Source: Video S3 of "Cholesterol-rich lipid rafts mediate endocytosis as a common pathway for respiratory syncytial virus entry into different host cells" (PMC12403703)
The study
The authors compare how several RSV strains get into human cell lines and primary bronchial epithelial cells, using inhibitors, fixed-cell staining and live imaging of labelled virus.

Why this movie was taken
It belongs to the single-particle tracking part, which follows virus in living HEp-2 and A549 cells with either lipid rafts or cholesterol labelled. This one shows A549 cells (human lung cancer line) with RSV, strain A2 according to the figure description (multiplicity of infection 50). Red: virus whose membrane was labelled with the lipophilic dye DiD. Blue: fluorescent cholera toxin subunit B, used to mark lipid rafts. No drug treatment is mentioned. Single panel, confocal time-lapse, with a grid overlay. The thin multicoloured line is a trajectory coloured by time (violet early, red late, per the colour bar). Printed clock 0:00:00 to 0:40:00 (40 min); the frame interval and the delay after adding virus are not stated. Scale bar 5 µm.

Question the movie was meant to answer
Where are the labelled virus particles relative to the cells and the lipid raft label, and how, if at all, do they move over time?

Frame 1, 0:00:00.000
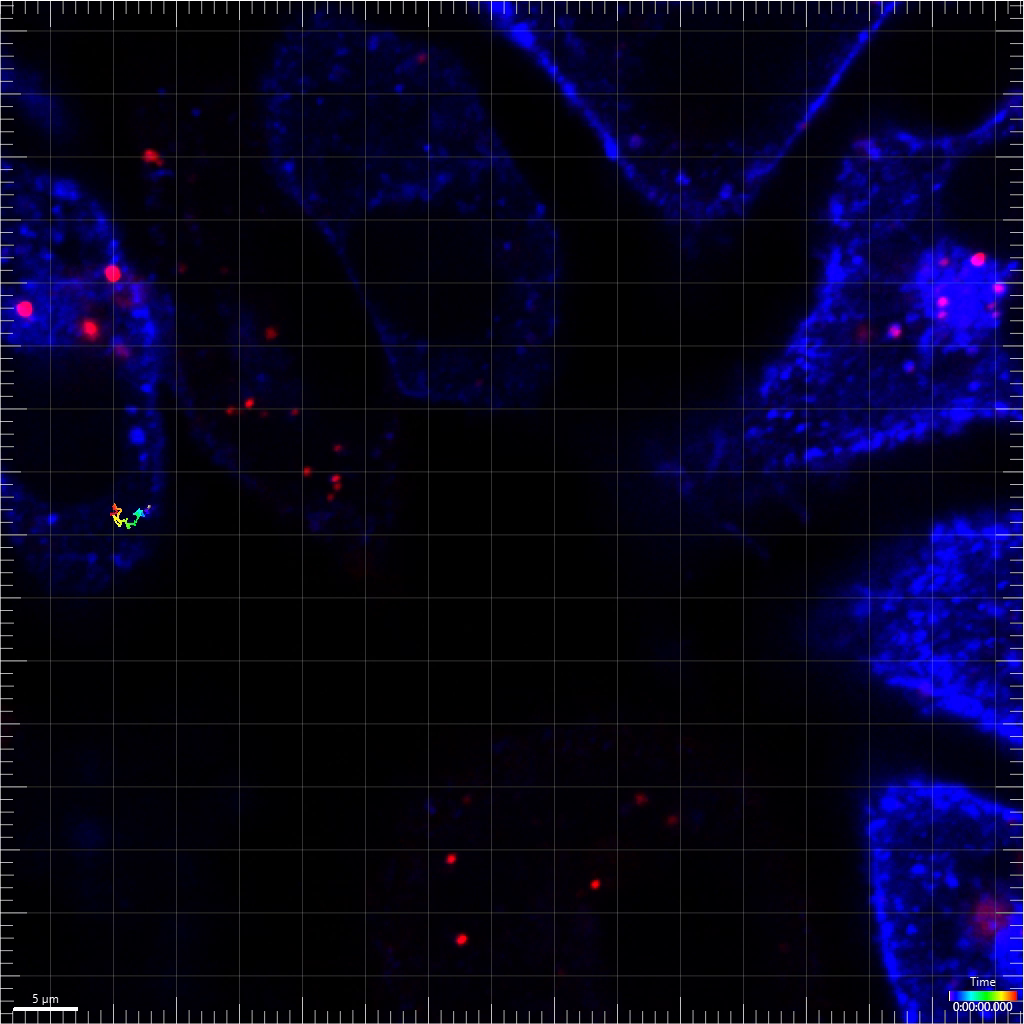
RSV is an enveloped virus that attaches through its G and F glycoproteins, and F then fuses the viral envelope with a host membrane, either at the surface or, as other work suggests, after uptake into endosomes. Here DiD reports viral envelope lipid, not the genome, and would stay in whichever membrane the envelope merges with. Cholera toxin B binds the ganglioside GM1, a raft-associated lipid; because cells also internalise it, it can mark endosomes and Golgi as well as surface rafts. The movie asks whether virus associates with these membranes and travels with them.

At clock zero the A549 cells already carry virus, so early attachment has been missed. GM1 label outlines cell margins and fills cytoplasmic puncta, but varies greatly between cells. In the right-hand cell, several DiD spots overlap a dense GM1-rich patch, probably perinuclear endosomes or Golgi, suggesting internalised virus, though one optical plane cannot exclude particles above it. Other particles lie over weakly labelled cells with little visible raft signal. The largest sharp spots, about 1.2 µm across and in the left cell, are probably clusters or virus-loaded endosomes. The pre-drawn track predicts one particle's tortuous path: about 8 µm of winding for a net shift of only 3 µm, from the left cell's margin inward.

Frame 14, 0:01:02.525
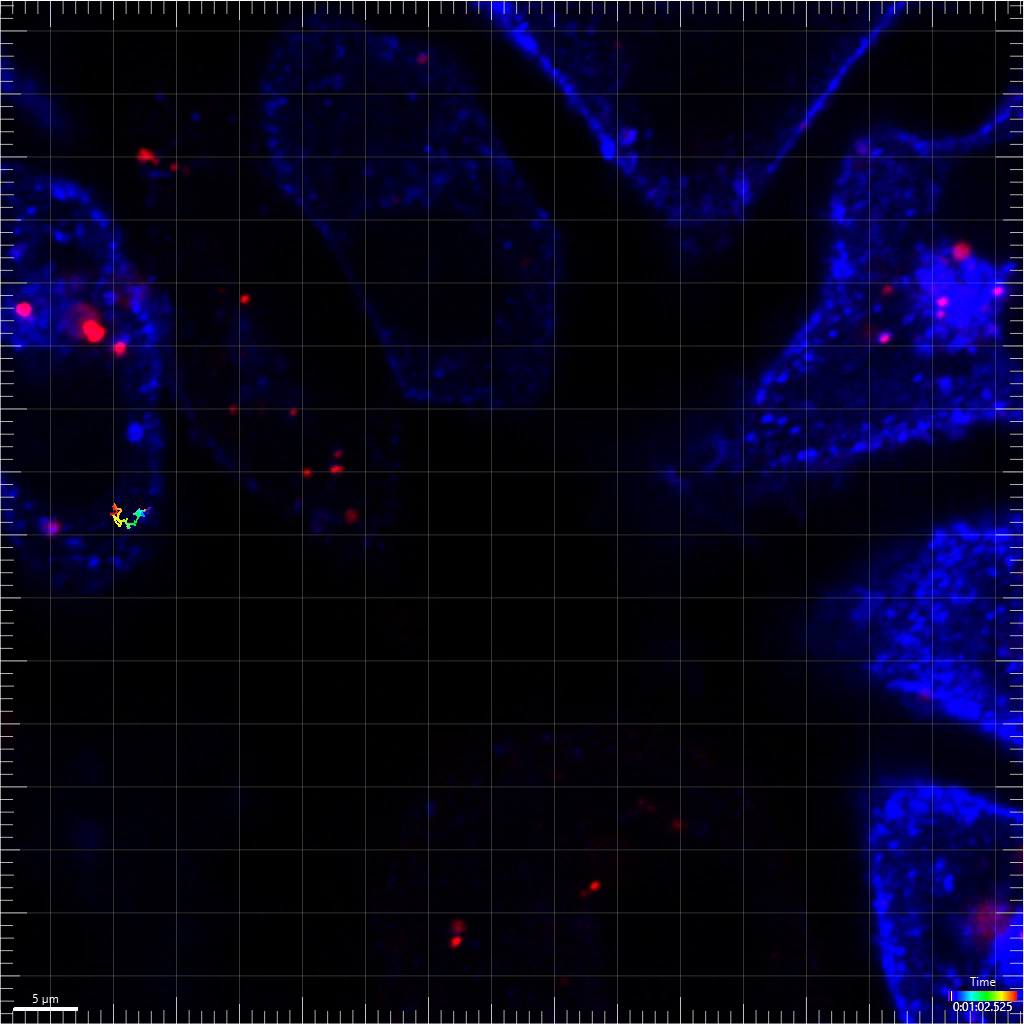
Several DiD-labelled particles now move in a directed way, while others stay nearly fixed, so virus in these A549 cells is probably held in several different environments. In the left cell, one large spot sits almost still, then travels about 3 µm inward in under 40 s to meet another near the nucleus. In the weakly labelled lower cell, a particle moves about 5 µm steadily toward its neighbour. In the cell beside the left one, a particle moves fastest: if its identity holds while it blurs and sharpens, it covers about 11 µm along that cell in a minute. Another there advances and then partly backtracks.

Net speeds of about 0.1–0.2 µm/s over such paths suggest motor-driven endosome transport with pauses, although drift along the surface, driven by cortical actin, remains possible. The two large spots end up touching, but light microscopy cannot tell endosome fusion from clustering.

In the right-hand cell, particles in the GM1-rich patch barely move; a nearby particle shifts about 1 µm, still overlapping GM1. Because the lower cell shows little raft label, the movement there gives no visible evidence of raft association.

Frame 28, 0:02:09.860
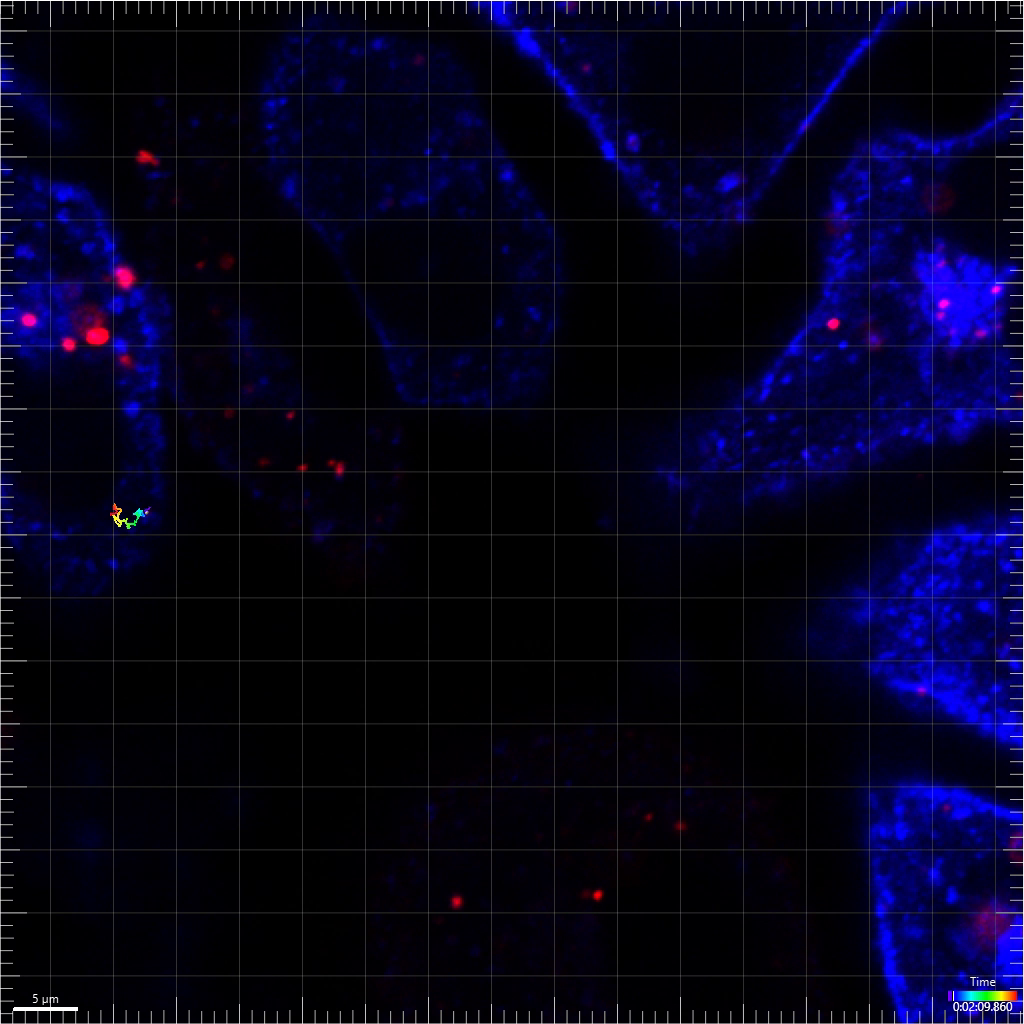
RSV-labelled structures in these A549 cells keep switching between holding still and moving, and one now runs outward. In the right-hand cell, a spot first seen between the GM1-rich patch and the margin travels about 6 µm to the margin in under 30 s (about 0.25 µm/s), blurring on the way, and GM1 overlaps it as it arrives. If its identity holds, this fits an endosome pulled by kinesin, though no motor is labelled. It then stays within about 1 µm, probably anchored at or just beneath the plasma membrane. The particles deep in the patch hardly move, as expected of cargo held in a perinuclear compartment, but a large spot on its upper edge blurs and drops from view.

In the weakly labelled lower cell, the two neighbouring particles separate: one travels about 3 µm away and drops from view while the other shifts about 2 µm, so their earlier approach was a passing encounter. In the left cell, by contrast, the two large spots stay together by the nucleus as one elongated body, consistent with a stable cluster or merging endosomes. Near that cell's edge a blurred spot sharpens in place, so it probably entered the optical plane, which shows neither new binding nor fusion.

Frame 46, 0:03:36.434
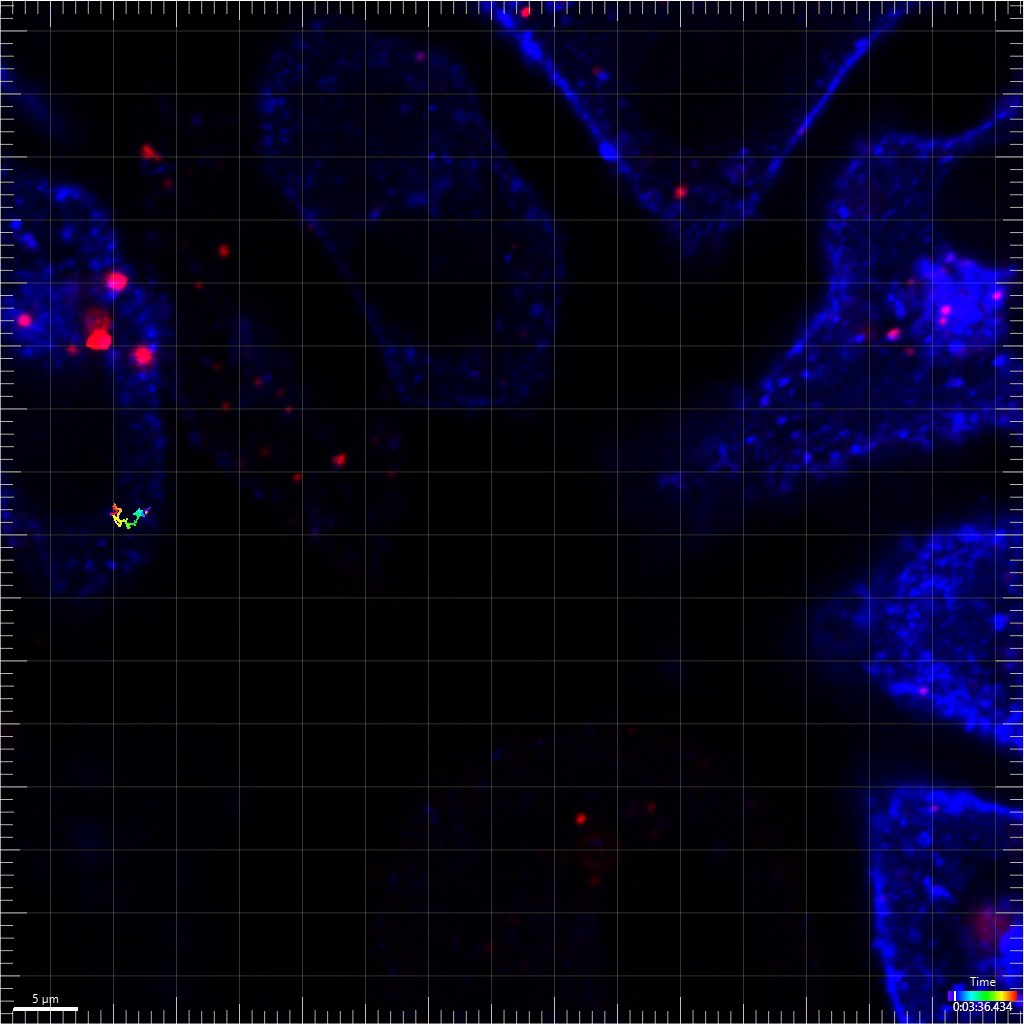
In the right-hand cell, a virus-bearing structure that overlapped GM1 creeps toward the GM1-rich perinuclear patch. It covers about 1.6 µm in 87 s (roughly 0.02 µm/s) and gradually comes into focus. Both signals move together for much of the way, so this is probably an endosome carrying virus and internalised raft lipid; by the end, DiD dominates the spot. The slow, steady creep could reflect brief motor pulls, crowding or gradual compartment remodelling, and it stops short of the patch, so delivery has not been shown.

The particle at that cell's margin shifts about 1 µm and then leaves focus, which weakens my earlier reading that it was anchored. In the weakly labelled lower cell, one particle drifts about 2 µm before disappearing, still without obvious raft label. Large spots appear within seconds in the left cell and the upper cell, probably entering the optical plane, since binding or uptake cannot be seen. The joined body by the left cell's nucleus persists.

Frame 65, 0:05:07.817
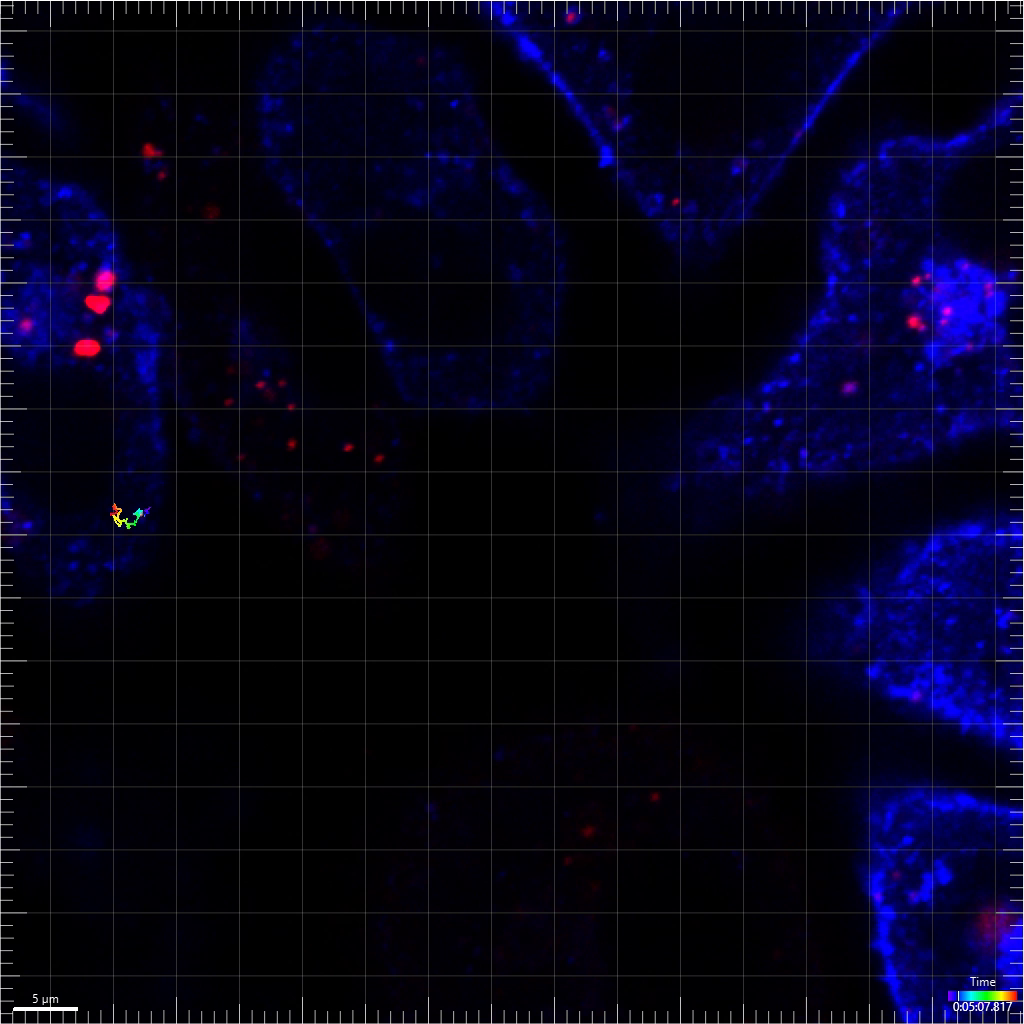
In the right-hand cell, virus-bearing compartments gather at the edge of the GM1-rich perinuclear patch, but by exchange rather than one-way delivery. The structure that had been creeping inward stops, then backs off and blurs. A spot carrying both DiD and GM1 ends up about 5 µm farther out; this may be the same structure, but the link passes through a dim phase and is not certain. Reversal would fit endosomes pulled by both dynein and kinesin. Meanwhile, a small particle appears to cover roughly 2 µm to the patch edge in about 15 s, and a blurred structure sharpens beside it, probably after moving vertically. DiD spots inside the patch barely move.

In the left cell, the joined body comes apart: two bright spots now lie about 3.5 µm from each other, one close to the upper spot. If these are the former partners, they were clustered rather than fused, so my earlier suggestion of a stable or merging body is weakened. Most particles in the neighbouring, weakly GM1-labelled cell shift little.

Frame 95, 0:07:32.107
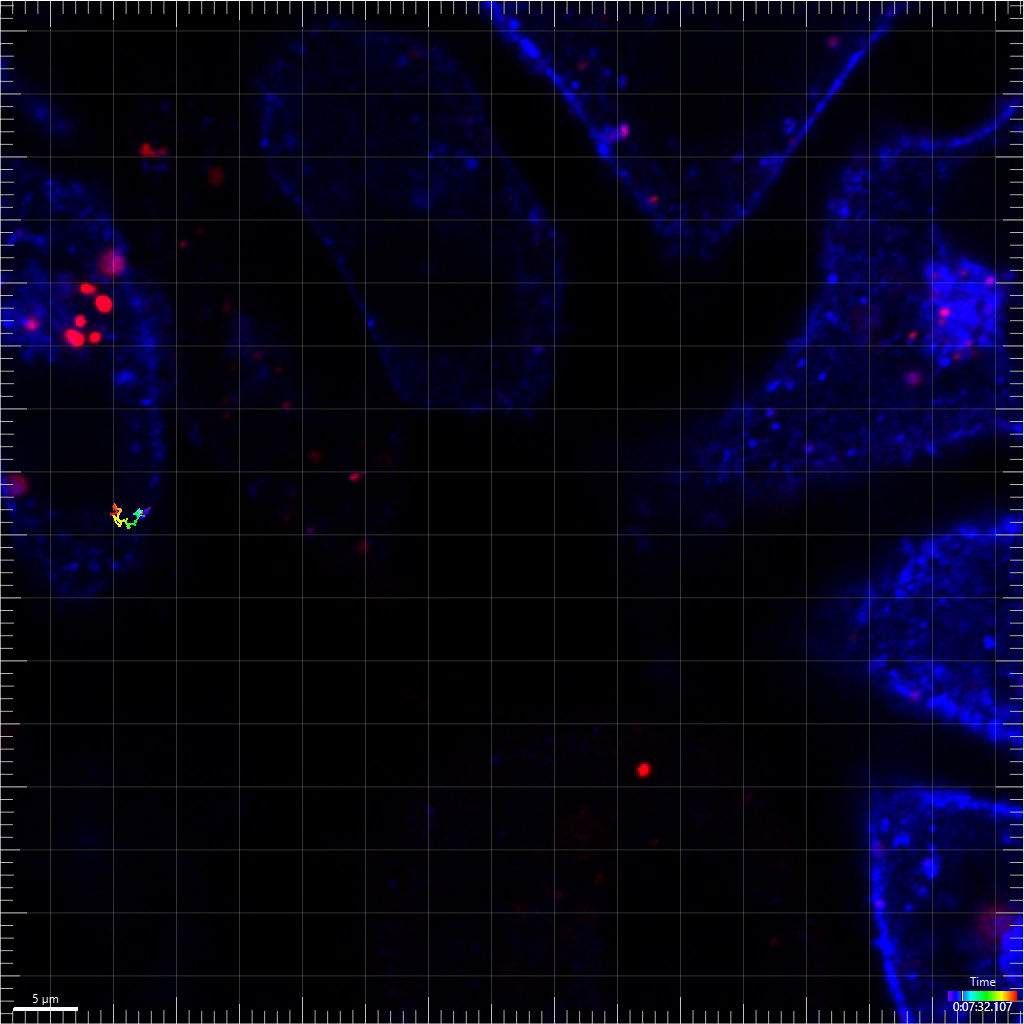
Some virus-bearing compartments in these A549 cells carry raft lipid and move in both directions. In the right-hand cell, the spot with both DiD and GM1 that had ended up farther out returns about 5 µm toward the perinuclear patch, mostly in the first 50 s. The bright DiD spots at the patch edge thin out, while one inside stays put. In the bottom right cell, another double-labelled spot creeps about 2.5 µm obliquely toward the margin at just under 0.02 µm/s, then blurs and fades. Opposing dynein and kinesin pulls on endosomes would explain this, though no motors are labelled.

In the left cell, the large bodies by the nucleus separate, touch again, and finally resolve into at least five spots, supporting clustered compartments rather than stable fusion.

In the lower, weakly labelled cell, one particle probably travels about 6 µm without visible GM1. It brightens strongly, most likely by entering focus, but a second particle vanishes nearby, so identity swap or merging remains possible.

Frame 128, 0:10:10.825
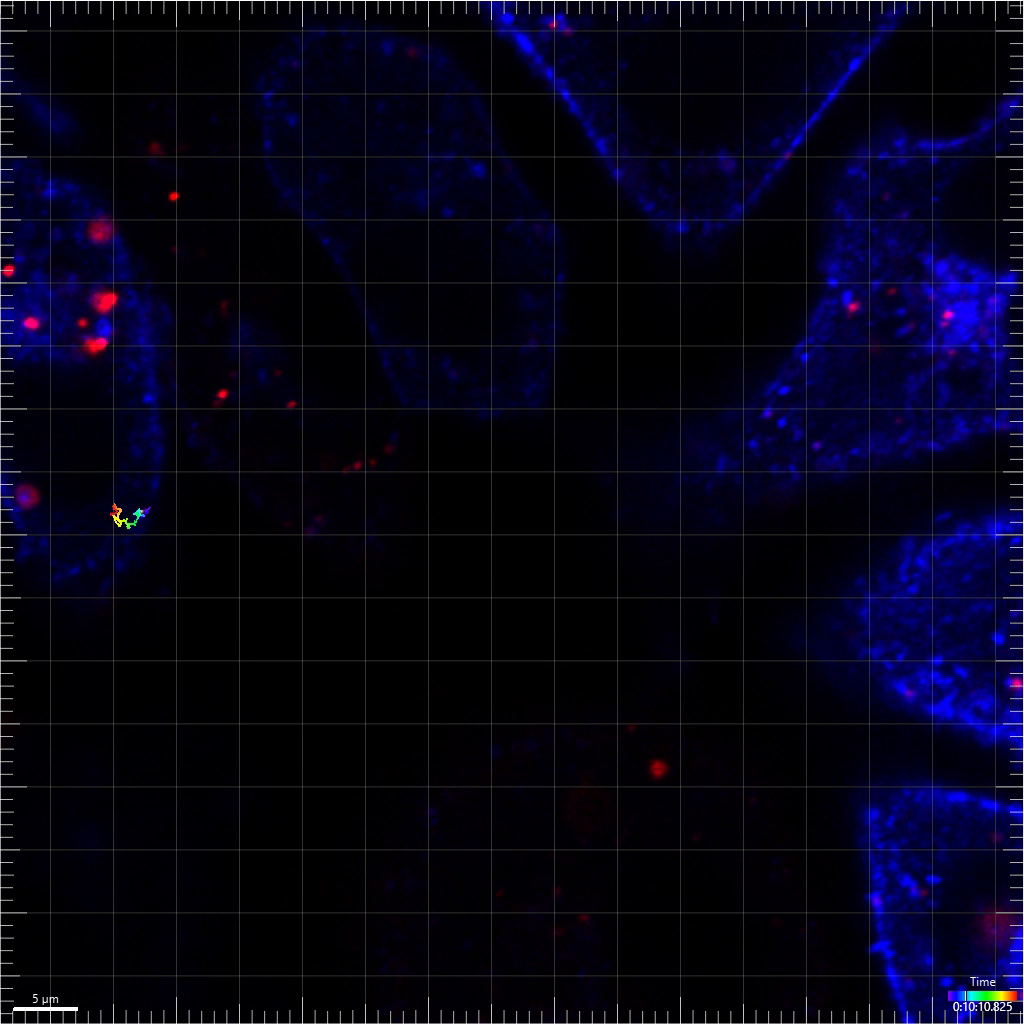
Virus-bearing compartments in the right-hand cell again separate and travel independently, while the GM1-rich perinuclear patch holds its own cargo. Beyond the patch one bright DiD spot is joined by another; the two touch, then part. One runs about 5 µm outward within some 20 s (about 0.25 µm/s) and blurs near the upper margin with GM1 around it. The other, also overlapping GM1, moves about 2 µm to the patch edge, steps back about 1.4 µm, and is at the edge again by about 9:37 before leaving focus. Such divergence fits clustered endosomes pulled by different motors, though division of one compartment is possible. Meanwhile a spot carrying DiD and some GM1 sharpens near the outer margin and moves about 1.5 µm inward. It could be newly internalised virus, but its uptake was not seen. The main DiD spot inside the patch stays fixed.

In the left cell, the separated bodies regroup into pairs, so contacts remain reversible. In the lower cell, the bright particle vanishes and a blurred one reappears about 1 µm away, supporting vertical movement over merging.

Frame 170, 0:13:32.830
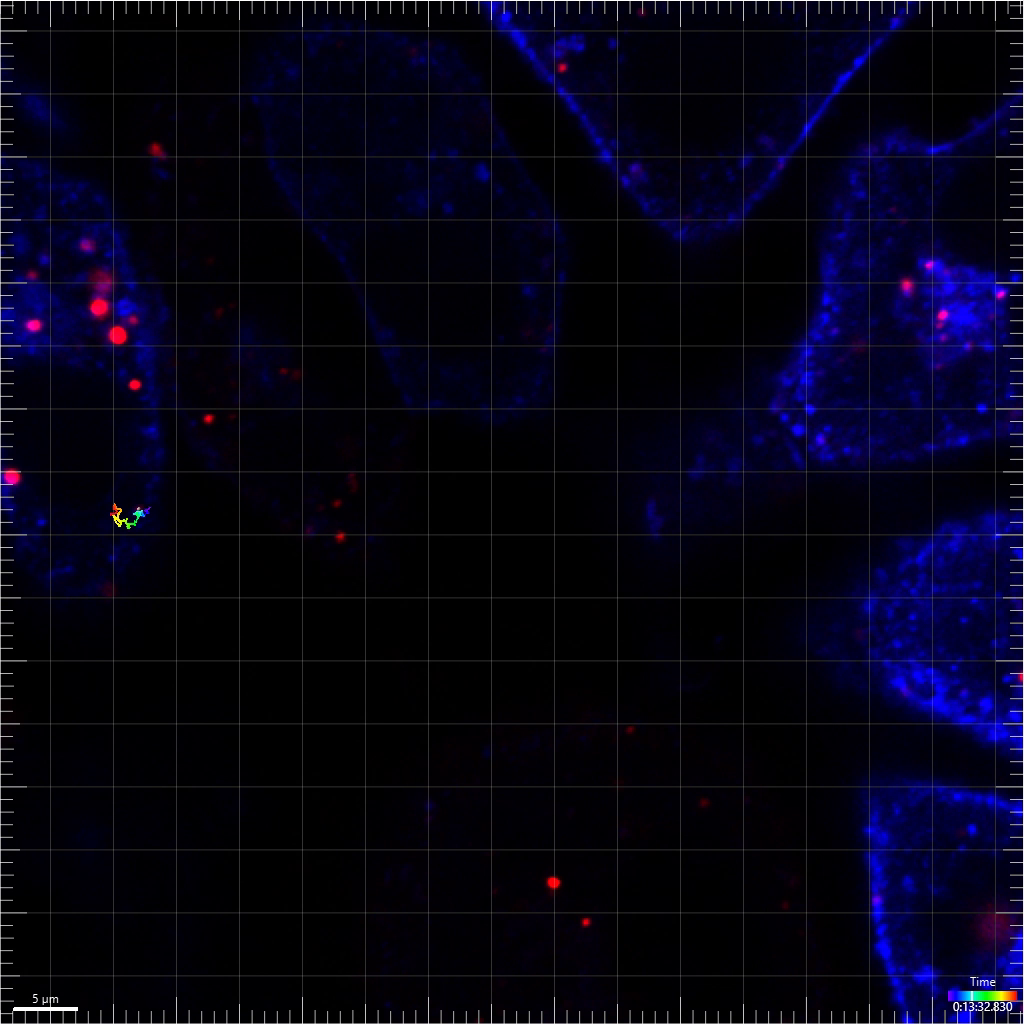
In the right-hand cell, virus-bearing compartments reverse direction and then collect at the edge of the GM1-rich perinuclear patch, so inward transport now outweighs outward. A spot carrying DiD and GM1 appears beyond the patch, shifts about 3 µm outward, then returns. By 12:25 two such spots sit at the edge and stay within about 1 µm for over a minute. One is probably the returning spot, the other perhaps the marginal spot that had blurred. This fits dynein winning over kinesin, then tethering near a pericentriolar endosome pool, though neither motors nor docking is visible. The main spot inside the patch again stays fixed.

In the lower cell, a body sharpens, moves about 2 µm within 34 s and then holds still for two minutes, without visible GM1. The earlier blurred particle fades separately, so at least two bodies were present.

In the left cell, the large bodies again separate, and a smaller one sharpens about 4 µm away beside the nucleus.

